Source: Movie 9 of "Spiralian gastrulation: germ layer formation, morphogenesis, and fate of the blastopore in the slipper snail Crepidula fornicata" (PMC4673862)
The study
The authors inject lineage tracers into single micromeres of living Crepidula fornicata embryos and follow the descendants through gastrulation, to learn how cells around the blastopore (where endoderm and mesoderm are internalized) behave and what they form.

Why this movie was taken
It follows two clones that start on the posterior lip of the blastopore, in one live, otherwise unmanipulated embryo at epiboly stage. Cell 3c was injected with fluorescent dextran (green) and cell 3d with diI (red), so all their descendants carry the colour; all other cells are unlabelled and black, including the blastopore. Single panel, ventral view, projected confocal slices; 3c descendants are on the embryo's right (image left), 3d descendants on its left (image right). Anterior is probably up, but this is not stated for this movie. 127 frames; no clock or scale bar. The paper's time-lapses used 5–10 min intervals; the interval here is not given.

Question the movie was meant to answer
How do the cells of the two clones change in shape, position and contacts over time?

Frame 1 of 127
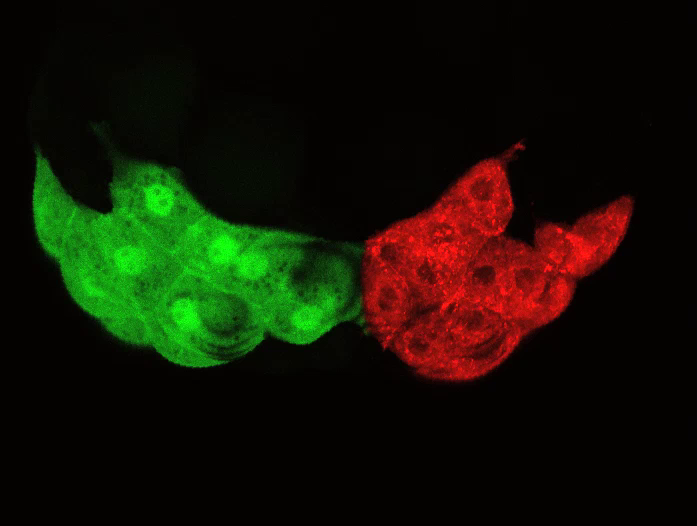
Two sister-quadrant clones form much of the posterior lip of the blastopore in this *Crepidula* embryo. In epiboly, a sheet of dividing micromeres spreads over the large yolky macromeres, and its leading edge becomes the blastopore rim as endoderm and mesoderm are enclosed. Rim cells must therefore advance, divide and exchange neighbours without breaking the sheet. Following 3c and 3d together tests whether the lip moves as a coherent front or its cells rearrange, and how the two clones behave where they meet.

Both founders have already divided into coherent patches of roughly ten cells, mirror-like across a narrow contact that is probably near the ventral midline. The smooth concave edge shared by the clones probably borders the unlabelled blastopore. Dextran fills 3c descendants and concentrates in their nuclei, whereas diI marks membranes and vesicles in 3d descendants and leaves nuclei dark; intact round nuclei indicate that most cells are in interphase. Cells at the lateral ends taper into points, and unlabelled neighbours probably occupy the notch in each clone. Rounded cells bulge along the opposite margin, while the 3c cell beside the contact looks stretched toward 3d. A single frame cannot show whether these shapes reflect migration, tension or recent division.

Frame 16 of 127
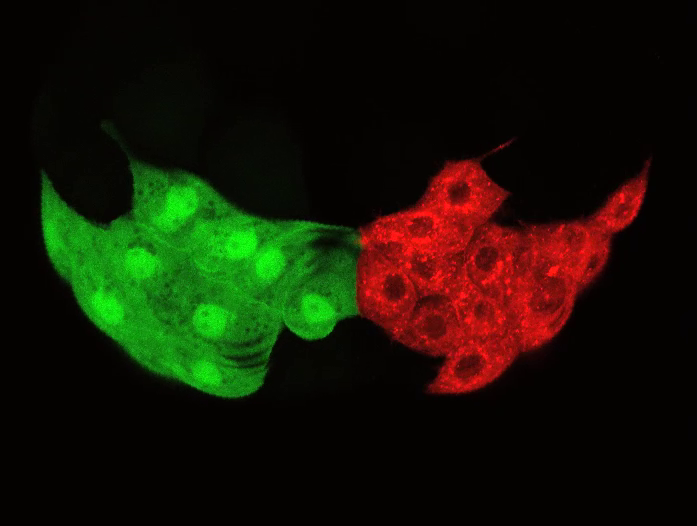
The two clones are spreading and changing shape while staying joined, and a lateral 3d cell has probably just divided. That cell is swollen, with no clear dark nucleus, at frames 2–3. A round body buds outward beside a second one at frame 4, and both contain dark nuclei by frames 6–8, which fits mitosis followed by nuclear reformation. The outer daughter then narrows into a spindle on a thin neck, and its tip ends up farther from the midline. In posterior 3d, the rounded edge gives way to a pointed cell projecting outward by about frame 6. The 3d cell nearest the blastopore keeps its thin process and gains a second sharp corner. Such shapes fit cells stretched between adhesive contacts with unlabelled neighbours, or actively crawling; the movie does not separate these.

The 3c posterior margin also becomes more angular, and more of its nuclei enter the projected slices, probably as cells flatten or the curved surface shifts in depth. I see no clear mitosis in 3c. The 3c–3d contact becomes a straight, broad boundary that no cell crosses. The stretched look of the adjoining 3c cell in frame 1 may partly have reflected incomplete slice coverage.

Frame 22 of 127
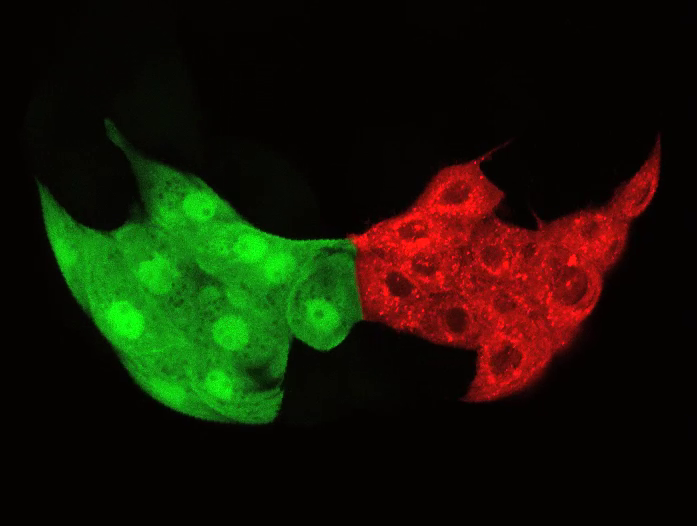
Both clones keep remodelling their free edges, with no further division that can be confirmed. Two small, round bodies appear side by side in the 3c interior at about frames 18–19, close to a full-sized interphase nucleus, but by frame 22 they are blurring rather than enlarging as sister nuclei would. They are more likely deep or weakly labelled structures crossing the imaged slices, although a telophase pair leaving the slices is not excluded. A better hint of coming mitosis is the 3c cell beside the lateral notch, whose nucleus loses its smooth outline at frame 22. The extra nucleus near 3c's posterior edge probably came into view as that edge extends posteriorly.

In 3d, the posterior pointed cell becomes more compact and its tip shifts away from the midline, widening the space between the clones' posterior margins. This space is probably occupied by unlabelled cells, but whether they push the tip aside or it crawls is unresolved. The lateral 3d spindle reaches farther forward and 3c's thin process persists. The 3c–3d boundary remains straight, so remodelling occurs without mixing.

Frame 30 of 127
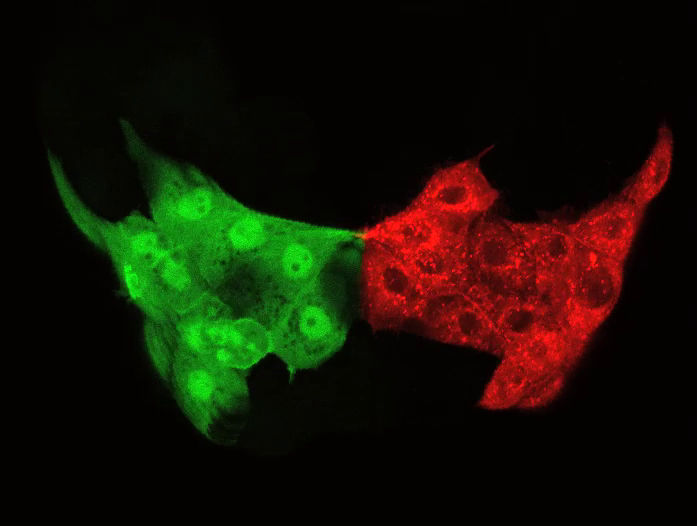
Cells in both clones are now dividing, and 3c's lateral margin is abruptly drawn in. In 3c, the cell beside the lateral notch rounds up by frame 25 as its nucleus becomes irregular. By frame 27 two rounded compartments flank a bright contact, and by frame 30 two nuclei are distinct, which fits mitosis followed by cytokinesis. A more posterior 3c cell goes through similar changes from about frame 27, but its bright bodies are still scattered. They could be lobed, reforming nuclei, though fragmentation is not excluded. The posterior 3d cell loses its dark nucleus and rounds up, then elongates with what look like two nuclei, so it has probably divided too.

Between frames 27 and 29, 3c's broad lateral edge retracts, leaving a thin anterior strand and a ragged margin. Contraction or rounding of the lateral cell is likely, but part of it may have left the slices. The straight 3c–3d contact holds. The two small bodies seen earlier in the 3c interior are gone by about frame 24, so they did not become a lasting pair of daughter nuclei.

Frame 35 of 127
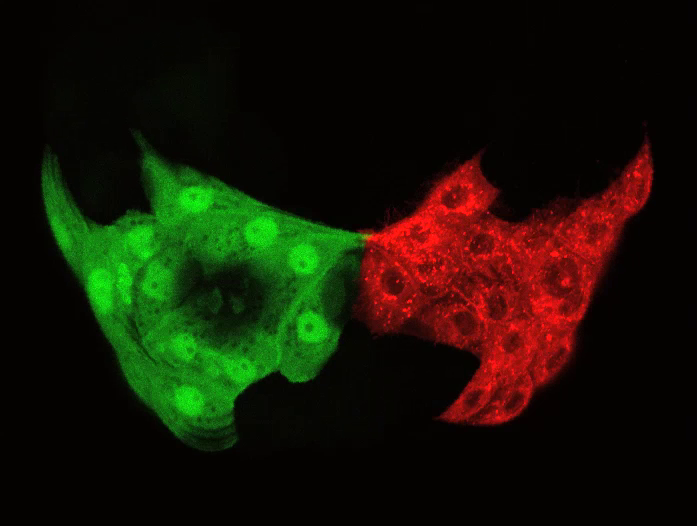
The dividing cells are finishing cytokinesis and flattening back into the sheet. In posterior 3c, the scattered bright bodies gather while the cell is still rounded, and by frames 34–35 two interphase-like nuclei lie in flattened daughters. This favours nuclear reformation after mitosis over fragmentation. In 3d, the posterior pair now shows two dark nuclei separated by a diI-marked membrane, confirming division. Their shared tip extends posteriorly and back toward the midline, perhaps by respreading.

The lateral 3c margin refills by frame 32, and a large nucleus appears in it by frame 33, outside the small, compact one. The earlier retraction was therefore temporary, or largely reflected a cell leaving the slices. Curved streaks along this margin probably reflect folds or cytoskeletal alignment in a stretched cell.

A dark area widens within 3c, with faint islands inside. Surface tissue probably curves out of the imaged slices there, so it is not clear evidence of a gap. The 3c–3d boundary still holds.

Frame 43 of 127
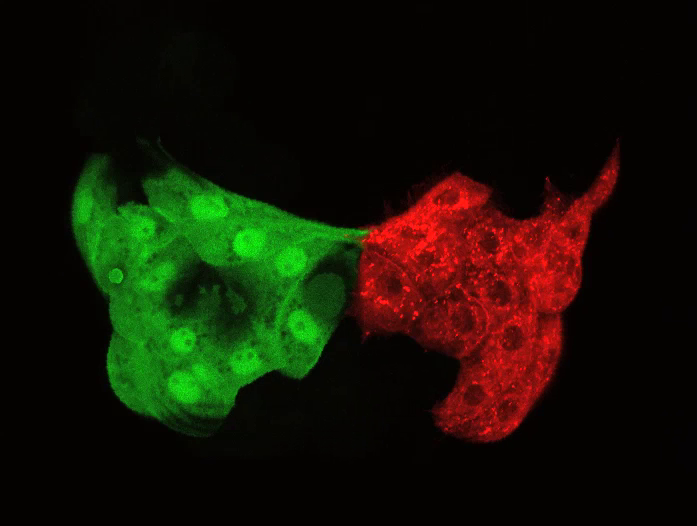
Lateral cells round up to divide as both clones draw in from their sides. In 3c, the lateral cell rounds up from about frame 38, and its large nucleus becomes irregular and merges into the cytoplasm by frames 40–41. Upper and lower compartments are visible by frame 43. This sequence fits nuclear envelope breakdown followed by cytokinesis, although neither tracer shows chromosomes. A lateral 3d cell also swells and loses its dark nucleus by frame 43, so it may be dividing too.

The labelled tissue narrows by about a tenth from side to side. Between about frames 40 and 42 its smooth lateral edges become scalloped, with clefts between bulging cells, and most of 3c's curved lateral streaks fade. Rounding in both clones explains much of the near-symmetry; a fall in tension along the lateral sheet, or changes in embryo shape or depth, could contribute. The small, sharply round body near the 3c constriction at frame 43 could be a vesicle, a cell fragment or condensed chromatin.

In 3d the posterior tip blunts as the clone extends posteriorly, while a fine spike grows in the lateral notch. Beside the midline, a dim oval in 3c sharpens, probably a deeper or weakly labelled cell. The clones still do not mix.

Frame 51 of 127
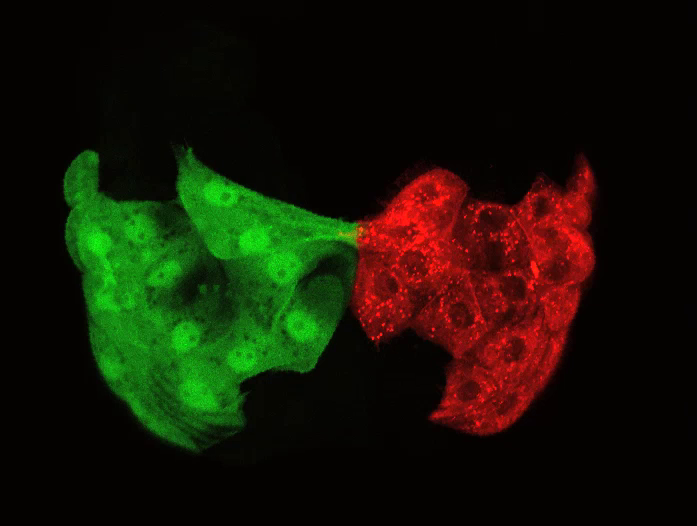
The lateral cells of both clones flatten back into the sheet after rounding, completing at least one division in 3c. Two nuclei appear in the paired lateral 3c compartments by about frames 45–46 and persist, which fits mitotic exit better than a single cell re-entering the slices. The clefts fill and the margin smooths by about frame 50. In lateral 3d, small dark nuclei return by about frame 47 where a swollen cell had shown none, so it has probably divided too. The small round body fades without becoming a nucleus, so a fragment or vesicle is now likelier than chromatin.

As rounding reverses, the posterior ends sharpen: 3c extends a tapered, streaked corner, and 3d's blunt tip becomes pointed toward the midline. The streaks again accompany stretched cells, consistent with folds or aligned cytoskeleton under tension. Anteriorly, 3c's lateral arm narrows to a knob and 3d's long spindle shortens, most clearly between frames 50 and 51, perhaps losing anchorage or leaving the slices.

Central 3d cells show larger nuclei and sparser diI, suggesting spreading. The clones still meet, with slight label overlap at the anterior contact, probably overlapping processes rather than mixing.

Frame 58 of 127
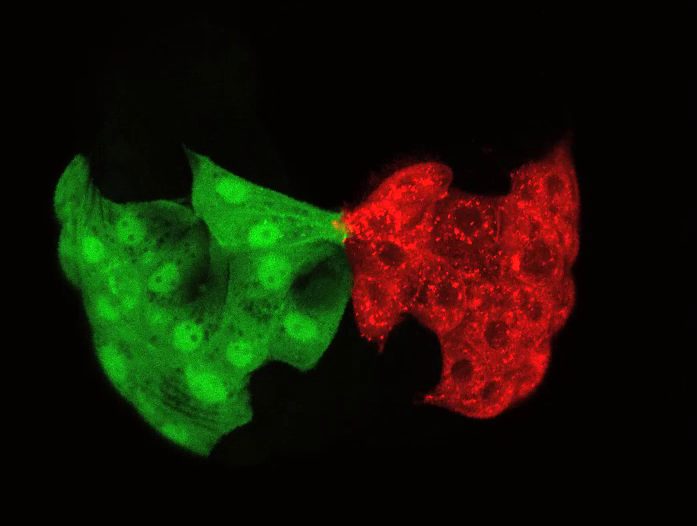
The clones stay attached while their edges reshape around unlabelled neighbours, most clearly in 3d. By about frame 55, its posterior notch has become a deep, smooth arch, with a fine spike on the medial cell and the posterior lobe's tip pointing toward the midline. An unlabelled cell bulging into the notch could produce that curve while the labelled tips stay anchored, but active protrusion at the tips is also possible.

The anteromedial 3d cells now carry a nearly continuous fringe on their blastopore-facing edge, where only scattered fine hairs stood around frame 30. These are probably growing cilia, since 3c² and 3d² descendants are known to become ciliated along the posterior lip [PMC5603038], although filopodia would look similar at this length.

The lateral 3d spindle is gone by frame 53. A broader arm replaces it, and its tip sharpens again by frame 58, so the cell probably reshapes or moves through the slices. Central 3d cells now hold closer-packed diI vesicles, which weakens my earlier inference of steady spreading. In 3c, posterior streaks fade, consistent with easing stretch or a depth change. Label overlap intensifies at the anterior junction, but neither clone invades the other.

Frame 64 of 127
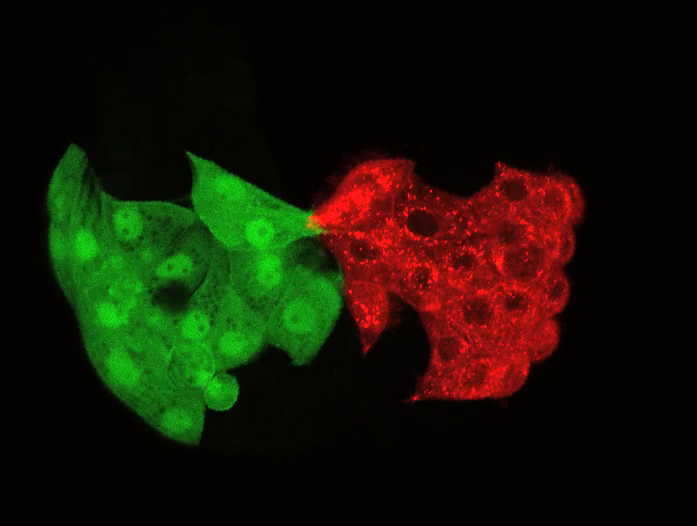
A posterior 3c cell beside the unlabelled notch has probably divided, leaving one daughter bulging from the sheet. Its large nucleus is lost around frames 60–61 as the edge swells. Two sharply outlined rounded bodies lie side by side by frame 63, and by frame 64 one protrudes as a small sphere. Cytokinesis with the daughters still rounded fits this sequence, but a bleb or extruding cell is not excluded until it respreads.

A posterolateral 3d cell does much the same at nearly the same time: it is swollen and without a clear nucleus at frames 60–61 and forms two rounded bulges by frames 62–63, so it has probably divided too. Farther forward, the lateral 3d spike retracts and the margin scallops while lateral 3c stays smooth and its arm sharpens. Division timing is thus roughly matched across the midline at the posterior ends, whereas lateral edge shape is set more locally. The medial and posterior 3d tips stay pointed toward the notch.

The anterior 3c–3d junction shifts toward 3c as the adjoining 3c cell shortens, slanting the previously straight boundary. The junction still holds, suggesting a strong adhesive anchor pulled by either clone.

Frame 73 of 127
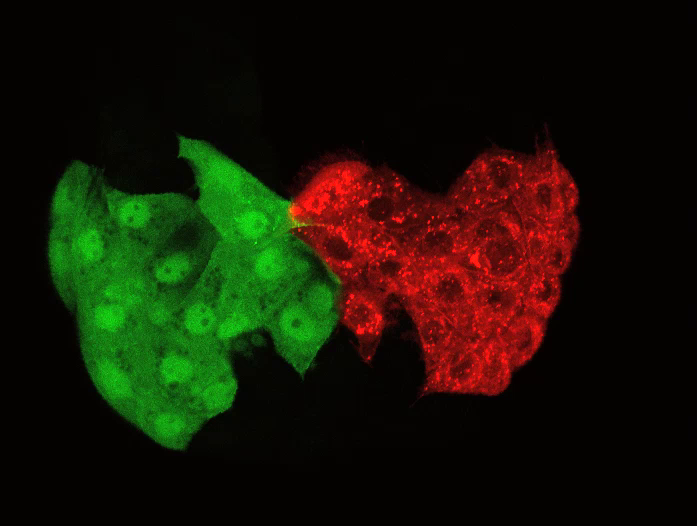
The posterior 3c daughters have flattened back into the sheet, which confirms division and argues against a bleb or an extruding cell. The protruding sphere merges with the margin by about frame 67, and two separate, well-filled nuclei are clear by frame 73. The dark area inside 3c also fills with labelled cytoplasm, so it was depth or curvature rather than a hole in the sheet.

In 3d, the medial tip cell retracts its point and turns ragged around frame 67, then sends a new tip the same way by frame 73. Its vesicles now ring a nucleus. This quick recovery fits active protrusion better than passive tethering, though re-anchoring to an unlabelled neighbour would look similar. A fine lateral spike also appears by frame 69.

The anterior junction shifts further toward 3c, while a thin dextran-labelled strand extends along the edge of 3d cells. It is probably a drawn-out contact or process, since no 3c cell body crosses.

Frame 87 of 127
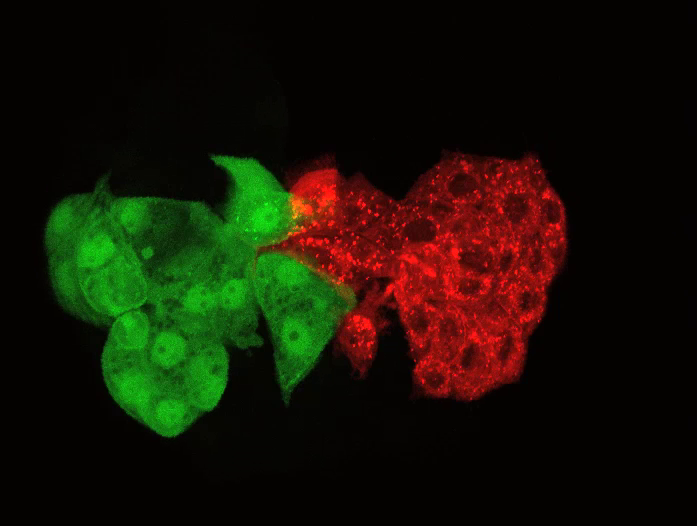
The 3d clone now intercalates into 3c, so the long-stable boundary between them is remodelled. From about frame 75 a 3d cell pushes a pointed wedge between the anterior 3c cell and the medial 3c cells. It advances steadily, and by frames 85–87 a thin diI line also runs along the far side of the medial pair, leaving those cells a distinct triangle. In this species, 3c² and 3d² descendants are known to intercalate across the midline at the posterior lip, zippering the blastopore narrower from posterior to anterior [PMC5603038]. This wedge is probably such an event, though a process sliding over or under 3c would project similarly. Meanwhile the anterior 3c cell shortens toward the midline and overlaps 3d more broadly. The earlier picture of clones that meet without mixing therefore no longer holds.

In 3d, the medial tip cell sends out fine projections and is pulled onto narrow strands as a gap opens from about frame 80, so its neighbours seem to be drawing apart.

A lateral 3c cell rounds up from about frame 83 and its nucleus turns diffuse. By frame 87 outlined, rounded bodies flank a deep cleft in the margin, so at least one cell is probably dividing.

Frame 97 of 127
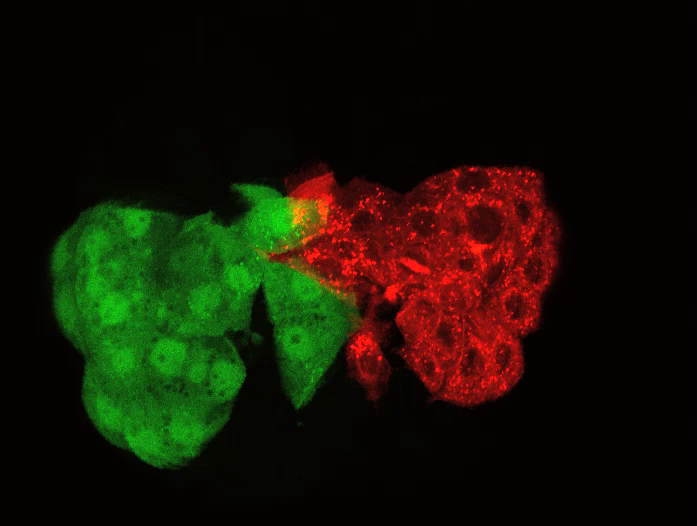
Lateral 3c cells finish dividing and respread, while the medial 3c cells are left nearly isolated from the rest of their clone. The outlined, rounded bodies flatten and the deep cleft closes by about frames 92–94, leaving separate nuclei, so division is now well supported. The posterior lobe broadens and extends posteriorly. Two small nuclei sharpen near its medial edge by frame 94, probably another division, though a depth change could also reveal them. A large, faint nucleus in the dark 3c interior confirms a weakly labelled or deeper cell there.

The slit beside the medial 3c triangle lengthens steadily toward the 3d wedge, probably filled by unlabelled cells as 3c tissue separates, but at frame 97 a short 3c bridge still spans the space between them. The diI line once seen there fades and the wedge advances no further, so 3d did not go on to encircle the triangle. The anterior 3c cell keeps shortening and its overlap with 3d widens, perhaps as one slides beneath the other.

The medial 3d tip cell remains on strands and elongates posteriorly, while posterior 3d rounds into a lobe.

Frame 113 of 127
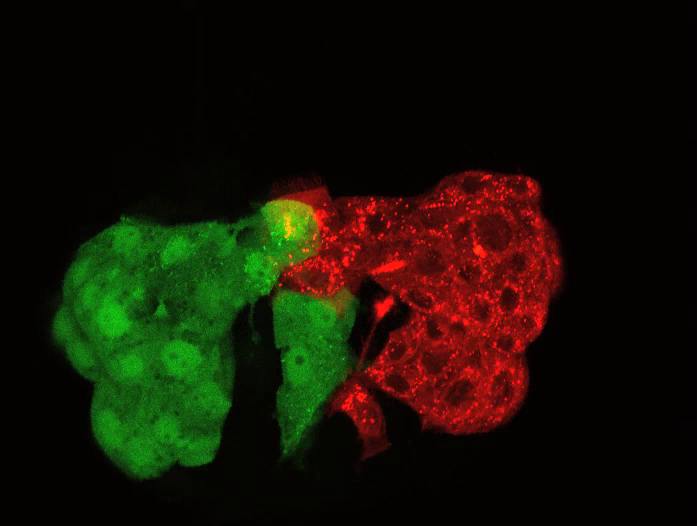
The medial 3c cells now appear nearly cut off from the rest of their clone, while 3d cells re-form contacts around them. The dark slit reaches the 3d wedge by about frame 105 and widens between medial and lateral 3c, as the wedge blunts into a broad cell front. The medial pair lengthens posteriorly into a column, so neighbour exchange has split the 3c patch, at least in these slices.

The medial 3d tip cell hangs on one straight thread from a bright diI mass as the gap opens, suggesting a tether under tension. From about frame 105 the posterior 3d lobe extends a corner toward the midline, meeting the thread's base by frames 108–110 and closing off the gap below, by crawling or being pulled. The tip cell rounds up, then elongates again.

The anterior 3c cell loses its pointed arm and rounds into a dome largely overlapping 3d, which favours one lying beneath the other. The adjacent 3d cell holds a dense, even fringe on its blastopore-facing edge. This is probably a ciliary tuft, because the same fringe is borne by diI-labelled 3c² cells whose cilia beat in another movie of this study. In posterior 3c, a rounded cell bulges at frames 108–110 and then flattens, probably a division.

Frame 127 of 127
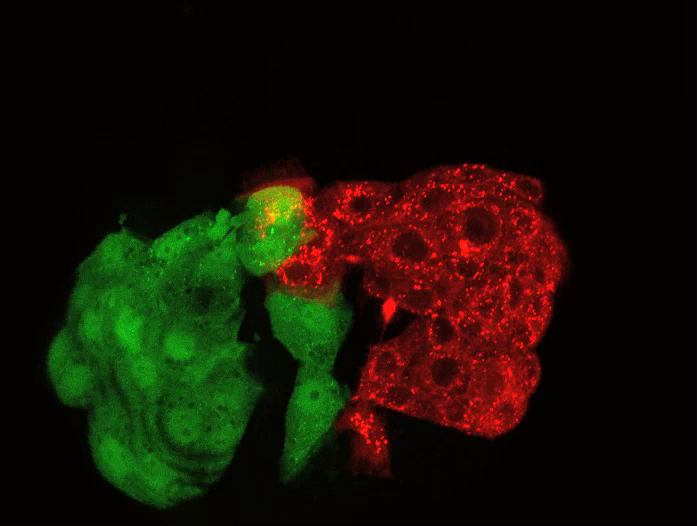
The 3c clone is being drawn into separate pieces along the midline, as its medial column thins into two cells joined by a narrow neck. The column is nearly straight-sided until about frame 120, then its neck loses about a third of its width. Both nuclei were already present, so this is probably a shrinking contact as unlabelled neighbours move in, rather than cytokinesis. In another movie of this study, 3c² descendants also form a necked column behind a separate ciliated cell, so the split is probably a regular outcome. Anteriorly, the bridge to lateral 3c thins to short strands and the slit opens up to it, while two 3c cells at the junction draw together into one oval. Midline tissue now alternates between the clones: 3c oval with ciliated 3d cell, 3d wedge, 3c column.

In posterior 3c, a cell beside the slit rounds up around frames 116–118 and by frames 119–120 is two bodies joined by a bright bridge, probably cytokinesis. The region then flattens into a broad, streaked sheet with a ragged medial edge, the streaks again accompanying spreading.

The posterior 3d lobe advances medially along the tether, leaving only a short free thread. Its lateral cells round and lose their nuclei from about frame 116, then nuclei return, probably after division. The fringe persists.

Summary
In *Crepidula* epiboly, micromere descendants form a sheet that spreads over yolky macromeres, with its leading edge forming the blastopore rim. Here the 3c and 3d clones remodel that sheet in two phases. Through about frame 58 they meet at a stable boundary while their outer cells taper, retract, round and divide. Clear examples are the paired nuclei at frames 30–35, the lateral 3c division at frames 38–47 and the respread 3c daughters by frame 73, so the sheet gains cells without breaking apart. From frames 58–64 the anterior junction shifts toward 3c. From about frame 75 a 3d wedge separates the anterior 3c cells from the medial pair, and by frames 97–113 a slit nearly isolates that pair from lateral 3c. By frame 127 the pair forms a necked column and the anterior 3c cells overlap 3d, while most of 3d remains one patch. This matches the midline intercalation of 3c² and 3d² descendants known to narrow the *Crepidula* blastopore from posterior to anterior [PMC5603038]. Frames lack a clock; the paper's usual 5–10 min intervals would make this roughly 10–21 h.

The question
The movie answers this largely. Shape changes are clear: cells stretch, round and respread repeatedly, often around divisions (frames 2–8, 24–35, 38–51, 60–73, 83–94). Contact changes are also clear: the boundary holds at frames 1–58, then 3d enters 3c (75–87) and 3c splits (92–127). Positions shift too: posterior lobes extend, anterior 3c cells draw toward 3d, and the medial 3d tip cell moves posteriorly on a tether. In projection the labelled tissue becomes about 15% narrower and 50% longer, as expected for convergence and extension, although much of the narrowing (frames 30–43) precedes the intercalation and accompanies cell rounding. The clones therefore rearrange at their junction rather than advance as one rigid front. Causes stay unresolved, because unlabelled neighbours are invisible, projection hides depth, and the embryo may tilt. The blastopore margin is inferred, so the movie cannot directly relate these movements to its closure.

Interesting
1. The medial 3c cells become a narrow column that pinches between existing nuclei (frames 113–127). Unlabelled neighbours may intercalate along the midline and elongate it. A similar necked column, separate from a ciliated cell, appears in another movie of this study with 3c² cells labelled, so I am confident of the separation, less so of the cause. A membrane label in all cells with depth-resolved imaging, then myosin inhibition, would test this.

2. The medial 3d tip cell stays linked to its clone by a thread while a gap opens, and the posterior 3d lobe later advances along it (frames 80–127). It could be a load-bearing adhesion, a protrusion or a persistent cytokinetic bridge. The link is clear, its nature is not. Laser cutting should cause recoil if it bears tension; midbody and actin markers would separate the alternatives.

3. Anteromedial 3d cells grow a fringe on their blastopore-facing edge: scattered hairs from about frame 30, nearly continuous by frame 58, and a dense tuft on the anterior cell to frame 127. It is probably ciliary, so differentiation would begin before and continue during intercalation. 3c² and 3d² descendants are known to become ciliated along the posterior lip and to form the ventral midline neurotroch [PMC5603038], and labelled 3c² cells in another movie of this study carry the same beating fringe. My confidence is high for the late tuft, lower for the first hairs, which could be filopodia. Acetylated-tubulin staining at successive stages would decide.

